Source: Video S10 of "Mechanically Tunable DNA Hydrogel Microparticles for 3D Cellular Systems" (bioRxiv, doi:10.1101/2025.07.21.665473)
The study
The authors make cell-sized gel beads entirely out of DNA (DNA hydrogel microparticles, DNA-HMPs) by linking together star-shaped DNA building blocks inside water-in-oil droplets. They vary the design of the building blocks, measure the material properties of the beads, and place the beads inside 3D cell cultures.

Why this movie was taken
It belongs to a set of time-lapses, one per bead design, of single beads inside spheroids of mouse liver fibroblasts. This one shows a bead of the 6-arm design, coated with the cell-binding peptide c[RGD]. Cells and beads were grown together in hanging drops, then the spheroid was embedded in alginate for confocal imaging. Yellow is td-Tomato expressed by the fibroblasts; red is ATTO-647N-labelled DNA of the bead. Single panel, a small cropped field; probably one optical slice near the middle of the bead, though the caption does not say so. The printed clock runs from 0.0 to 13.5 h, about 0.5 h per frame. Scale bar 20 µm.

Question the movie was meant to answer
What happens to the shape and size of a 6-arm bead, and to the cells around it, over several hours inside a spheroid?

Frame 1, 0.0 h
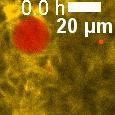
Fibroblasts in a spheroid pack together without a scaffold, holding one another through cadherin contacts and whatever matrix they secrete. In other fibroblast spheroids a contractile surface layer a few cells thick is under tension and compresses the tissue inside it (PMC6329783). Here the cells have enclosed a cell-sized bead built only of DNA. Its c[RGD] coat offers a ligand for integrins, so neighbouring cells can probably grip it, pull on it and press against it much as they would against matrix. The bead's shape therefore acts as a passive readout of local stress: isotropic pressure should change its volume, uneven pushing or pulling should distort it, and nucleases or uptake by cells could erode it. Six-arm junctions should favour a stiffer gel, since in other bulk DNA gels the storage modulus rises with arm number (PMC13042906).

At the start the bead is intact and nearly circular, about 22 µm across, with ATTO-DNA spread fairly evenly through it, so neither strong uneven load nor obvious erosion is evident. Fibroblasts already lie close against much of its edge, their td-Tomato brightest at the top, though contact alone does not prove integrin adhesion. Elsewhere in this set td-Tomato is brighter at cell outlines than in cell interiors, so thin bright lines here probably mark cell edges. A separate compact DNA spot a few micrometres wide lies among the cells; it could be a small bead, a fragment or internalised DNA.

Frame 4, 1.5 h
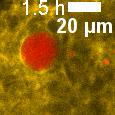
The cells are moving the bead through the tissue without deforming it much. Over 1.5 h it travels about 11 µm, half its own diameter, mostly toward its underside. In the first half hour the surrounding cell texture also shifts by about 4 µm, but sideways; in the next hour the bead sinks nearly 8 µm while the cells beside and beneath it shift only about 1–2 µm per half hour, and not steadily the same way. Simple carriage by the whole tissue or stage drift cannot account for that, so neighbouring cells probably exchange places with the bead, pushing or pulling it locally. The compact DNA spot some 40 µm away covers a similar distance in a similar direction, if it is the same spot, but makes most of its move in one step.

The fibroblasts reshuffle around the bead: the bright cell body first against its upper side is no longer there, and by 1.5 h a thin td-Tomato rim follows the trailing flank and underside, consistent with a flattened cell edge on the surface, while the leading flank shows none. The bead stays 21–22 µm across and nearly round, so net load is too weak or too even to distort this network visibly. Fainter DNA spots now lie among the cells, but could have entered the optical slice; the intact bead edge gives no sign of shedding.

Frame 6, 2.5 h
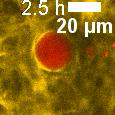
A fibroblast edge again lines much of the bead while the bead changes course. Having sunk toward its underside, it now moves almost purely sideways, about 8.5 µm in the hour or 4 µm per half hour, away from the flank that carries the td-Tomato rim. The surrounding cell texture shifts the same way but by less, roughly 2–3 µm per half hour beside the rimmed flank and 1–2 µm beneath the bead. Tissue motion therefore probably carries part of the displacement, and local pushing by cells on the trailing side could supply the rest. The small DNA spots change too much between frames to follow.

The rim dims at 2.0 h and then returns as a brighter, nearly continuous arc around the trailing flank and underside, so it fluctuates rather than growing steadily. Integrin binding to c[RGD] could support such spreading, but a cell edge squeezed against the bead would look similar, and adhesion is not labelled.

The bead remains 21–22 µm across and nearly round, showing no lasting deformation. Its ATTO-DNA signal dims by about a sixth without a retreating edge, which fits bleaching or a focus change better than surface erosion.

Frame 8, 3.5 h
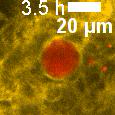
The fibroblasts are renewing their contacts around the bead rather than steadily enclosing it. The bright td-Tomato arc on the trailing flank and underside first thins into a nearly complete rim. By 3.5 h it has mostly gone from that flank, leaving a short strip on the underside, while a brighter cell edge caps the opposite pole. This turnover fits cells sliding past or remodelling protrusions, though a shifted optical slice could also change which contacts are seen.

The bead moves about 6.6 µm in the hour, a little slower than before, and veers toward its underside. In the first half hour the surrounding cell texture makes nearly the same move, about 3 µm, so tissue motion or drift carries the bead. In the second half hour the bead advances another 3.4 µm while the tissue shifts only about 1 µm, so local rearrangement takes over. It also closes in on the neighbouring cluster of DNA spots, if these are the same spots.

The bead remains nearly round at about 22–23 µm, with no lasting indentation. Its weaker, uneven ATTO-DNA signal, down by about a third since 1.5 h but with no loss of width, fits a focus change or overlying cell better than erosion.

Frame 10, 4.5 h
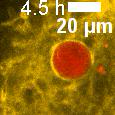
The fibroblasts are again lining much of the bead, while it moves in a stop-and-go way rather than at a constant drift. The bead barely shifts for the first half hour, then jumps about 6 µm sideways, leading flank first, in the next. The surrounding cell texture jumps too, by about 3–4 µm in a broadly similar direction, so more than half of this step is shared motion of the tissue or field, and the remainder is the bead slipping relative to its neighbours. A nearby DNA spot seems to move during the pause, though its identity is uncertain.

The td-Tomato rim returns first as partial arcs, then as a bright band along the trailing flank, with a short patch on the leading side. Cell edges could be spreading on c[RGD] or be pressed thin against the bead; a change of focus may also reveal contacts that were blurred before.

The bead stays round at about 22 µm, without a dent during its advance. Its ATTO-DNA signal recovers most of its earlier loss and evens out, so most of the dimming was optical, not bleaching or DNA loss.

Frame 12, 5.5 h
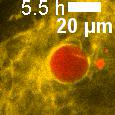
Thin fibroblast edges now reach over or into the bead's margin. At 5.0 h a short td-Tomato streak runs inside the upper trailing shoulder; by 5.5 h it is gone and another line runs inward from the upper leading shoulder, beneath a thin td-Tomato loop that arches over a darker space. The ATTO-DNA beneath this line falls by only about a tenth and continues on both sides. A narrow process lying across the bead, or pressed into a shallow groove, would fit; a deep notch would not. The bead's DNA outline stays round to within about half a micrometre and about 22 µm across, so the contact has not reshaped the bead as a whole, and nothing suggests general compression or erosion. That the streaks change place within half an hour fits brief probing by cell protrusions.

The bead's advance has stalled: it sinks about 2 µm, then slips back slightly while td-Tomato thickens on its trailing flank. If the two neighbouring DNA spots are the same as before, they draw closer together while the bead barely moves, so local cell rearrangement is acting alongside any drift.

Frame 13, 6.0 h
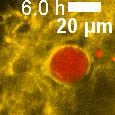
The contact at the upper leading shoulder has gone: the line running in from it disappears within half an hour, and a thin, nearly continuous td-Tomato rim now covers that shoulder. If a cell edge had pressed a shallow groove, the six-arm network closed it without a lasting mark, as an elastic gel should. A process that lay across the bead and then withdrew would look the same. The bead stays round at about 22 µm, with no sign of compression or erosion.

The bead hardly moves, yet the fibroblasts around it keep rearranging. The cell edge on the trailing flank becomes thinner, and the broad dark area well beyond that flank is largely filled by td-Tomato tissue, leaving small dark pockets that could be gaps or nuclei. Cells probably moved in, although a shifted slice could contribute. The neighbouring DNA spots also change position, which suggests local motion if they are the same ones.

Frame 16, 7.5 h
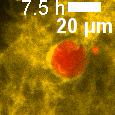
The fibroblasts now crowd one side of the bead and reach over its margin at several places. On the trailing flank the td-Tomato rim thickens within an hour into a crescent roughly 3 µm deep, and it remains as a cap at 7.5 h while coverage on the opposite side thins. A cell edge wedging in or gathering on c[RGD] could build it.

A td-Tomato line inside the lower trailing edge is visible by 7.0 h and clearer at 7.5 h, when the upper leading shoulder is also notched, this time in the ATTO-DNA outline itself, by about 1 µm. DNA missing from the outline favours a cell edge pressing in there over a process merely lying above. The bead appears slightly narrow at 7.5 h, about 20 by 22 µm, but its leading edge is also blurred and the round bead looked just as narrow at 0.5 h, so this is weak evidence for squeezing. Its brighter ATTO-DNA gives no sign of DNA loss.

The bead shifts only about 3 µm overall, upward, so cells are rearranging around a nearly stationary bead.

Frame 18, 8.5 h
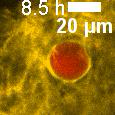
The fibroblasts line more of the bead and still intrude on its upper side. At 8.0 h a td-Tomato line runs inward from the upper leading shoulder, with ATTO-DNA above and below it; along the line the DNA signal falls by about a third. That fits a thin cell edge pressed into a groove in the gel, although a process just above the slice would account for part of it. By 8.5 h the line is gone and only a slightly angular leading shoulder remains, so the gel has closed over most of the disturbance. This shoulder has now been contacted in several frames, which suggests that one neighbouring cell keeps probing it.

At 8.0 h the leading edge is too blurred for a reliable width. By 8.5 h it is sharper and the bead measures about 21 by 23 µm, so the earlier apparent narrowing has not lasted.

The thick trailing crescent thins into a td-Tomato rim that continues beneath the bead and up the leading flank, consistent with a cell edge spreading along the surface. The bead barely moves. ATTO-DNA dims, especially near the top, without shrinkage, so an overlying cell or focus explains this better than erosion.

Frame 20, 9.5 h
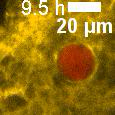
The bead is travelling again, and tissue motion carries part of it. It advances about 4.4 µm sideways, leading flank first, slightly faster in the second half hour. During that second half hour the cells on both sides and beneath shift the same way by about 2 µm, most of the bead's own 2.7 µm step, as bulk tissue flow or stage drift would give. In the first half hour the surrounding cells do not move together with it, so local rearrangement contributes there.

Local contacts still turn over. The trailing td-Tomato rim thins by 9.0 h and is reduced to a small patch by 9.5 h, while a cell edge first caps the upper leading shoulder and then lines the leading flank. Cells could be sliding or detaching and respreading, though a focus shift may contribute.

The leading shoulder has rounded out, with only a tiny dark nick left on it, so the gel shows no lasting dent. The bead remains about 22 µm across. Its ATTO-DNA signal becomes more even but about a fifth weaker; bleaching, overlying cells or focus could do this, and without a smaller outline it is not evidence of erosion.

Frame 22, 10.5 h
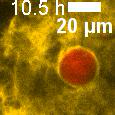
The fibroblasts wrap most of the bead again, and it stays close to round beneath them. By 10.0 h a td-Tomato edge has returned to the trailing flank as a bright arc, with a fainter rim along the underside. By 10.5 h the rim is nearly continuous and thickest over the top and upper trailing shoulder. Cells could be respreading on c[RGD] or pressed thin against the gel; better focus may also help reveal the rim.

The bead is about 21–22 µm across, with a softer lower leading edge at 10.5 h, and the nick on its upper leading shoulder is gone, so the earlier disturbance there leaves no visible dent. ATTO-DNA brightens slightly but stays well below its starting level. Bleaching, overlying tissue or DNA loss could keep it low; the outline alone does not show loss.

The bead sinks about 2 µm in the first half hour, then almost stops. Meanwhile the surrounding tissue changes pattern: the dark pocket seen among the cells at 9.5 h is no longer recognisable, and a rounded, dim area, possibly a nucleus, appears within a brighter cell. Local rearrangement or a shifted slice therefore accompanies any bulk drift.

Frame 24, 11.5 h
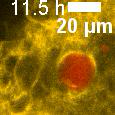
The fibroblasts now appear to load the bead unevenly, and it lengthens. By 11.0 h it measures about 23 by 20 µm, its underside narrows, and a short td-Tomato line enters from below. By 11.5 h it is no rounder, about 23 by 20 µm with an aspect ratio near 1.2, the most elongated so far, and the lower trailing flank is flattened beside a bright td-Tomato streak that curves inside that edge. A cell edge pressing into the gel there while neighbours hold its other sides would explain both the stretch and the streak, though a tilted or shifted slice could contribute. The td-Tomato rim fades from the trailing flank but stays bright over the top and upper leading shoulder.

The bead sinks about 3 µm, while the surrounding cells shift mainly sideways, then nearly stops. On its trailing side, dim cell interiors with thin bright borders emerge, while a dark area far beyond expands as td-Tomato tissue recedes, from cell movement or a shifted slice. A DNA spot 4–5 µm wide brightens near the bead; with no matching gap in the bead, it more likely entered the slice than broke off.

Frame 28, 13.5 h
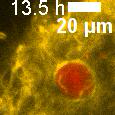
Fibroblast edges now cut into the bead, and its outline becomes irregular without recovering. At 12.0 h the lower trailing flank has a bite nearly 2 µm deep in the ATTO-DNA. It fills in by 12.5 h as td-Tomato caps the top and upper trailing shoulder, but then a td-Tomato line runs down inside the leading flank. Along this line the DNA signal falls by about half, with a weaker sliver of DNA roughly 3 µm wide outside it. By 13.0 h the line is part of a nearly closed td-Tomato contour around the main body, and by 13.5 h a curved line follows the inner trailing edge and a short streak enters from the lower leading side. DNA that dips at the line and resumes beyond it fits a cell process in a cleft that partly sets off a lobe of gel; a process merely overlying the bead would not remove DNA signal. One slice cannot show how deep the cleft runs.

The bead sinks about 5 µm, in steps. On its far trailing side, a bright tissue border forms and then recedes as the dark area expands, perhaps the spheroid edge retracting, or a shifted slice. The bead ends at about 20 by 22 µm, slightly smaller in section than at the start and no longer smooth, yet still one body.

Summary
Fibroblasts in a spheroid compress their interior through a contractile surface layer (known from other fibroblast spheroids, PMC6329783), and here they enclose a DNA gel bead whose c[RGD] coat offers an integrin ligand. The bead reports local load through its shape. It moves about 23 µm in the first 3.5 h, first downward and then sideways, and later in steps, ending about 37 µm from its start. Surrounding tissue shares some of these moves (2.5–3.0, 4.0–4.5 and 9.0–9.5 h) but stays nearly still during others (0.5–1.5 h), so local cell rearrangement acts alongside bulk motion or drift. td-Tomato rims form and fade: an arc at 2.5 h is largely lost by 3.5 h, a near-complete rim appears at 6.0 h, coverage is partial at 9.5 h and extensive again at 10.5 h. Cells therefore seem to renew contacts rather than enclose the bead once, though focus shifts may exaggerate this. Until about 10 h the bead stays close to round while brief td-Tomato lines cross its margin from 5.0 h on. At 11.0–11.5 h it elongates, and from 12.0 h its outline is irregular, with td-Tomato lines inside it where the DNA signal is depleted.

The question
The movie answers this partly. The 6-arm bead survives 13.5 h as one body with little overall change in size: its DNA section is equivalent to a circle of about 22 µm at 0.0, 6.0 and 9.5 h and about 21 µm at 13.5 h. That small decrease is near the frame-to-frame scatter and could come from a shifted slice. Its shape does change. Early disturbances recover within about half an hour (5.5 to 6.0 h, 8.0 to 8.5 h), but elongation to an aspect ratio near 1.2 at 11.5 h is followed by a bite at 12.0 h and intruding lines at 12.5–13.5 h, with no return to a smooth circle before the movie ends. In the sister movies the flexible 6-arm bead stretches further, to about 1.4, and the 3-arm bead is divided into lobes by cell edges. This bead therefore deforms less in outline than those two, but one bead per design and one probable slice give neither volume, stress nor stiffness. The cells stay against the bead and repeatedly rearrange.

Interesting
1. Thin td-Tomato lines lie inside the bead's outline. At 5.5 h the DNA signal drops by only about a tenth along such a line, at 8.0 h by about a third, and at 12.5 h by about half, with DNA on both sides. Cell edges may at first lie across the gel and later press clefts into it, as they seem to do when the 3-arm bead becomes lobed. I am moderately confident of a real cleft late on; its depth is unknown. Fast z-stacks with a membrane marker, plus actomyosin inhibition, would test this.

2. The td-Tomato rim turns over within about an hour. Cells may detach and respread, or slide past while pressed thin. I am moderately confident of turnover, but not that integrins drive it. Beads without c[RGD] or with a scrambled peptide, alongside labelled paxillin, would separate adhesion from passive packing.

3. Small DNA spots lie among the cells from the start and vary in number and position. They could be small beads, shed fragments or DNA taken up by cells; the nearly steady size of the large bead argues against major shedding, and I am unsure which applies. Volumetric tracking with lysosome and membrane markers, plus nuclease-resistant DNA, would test this.

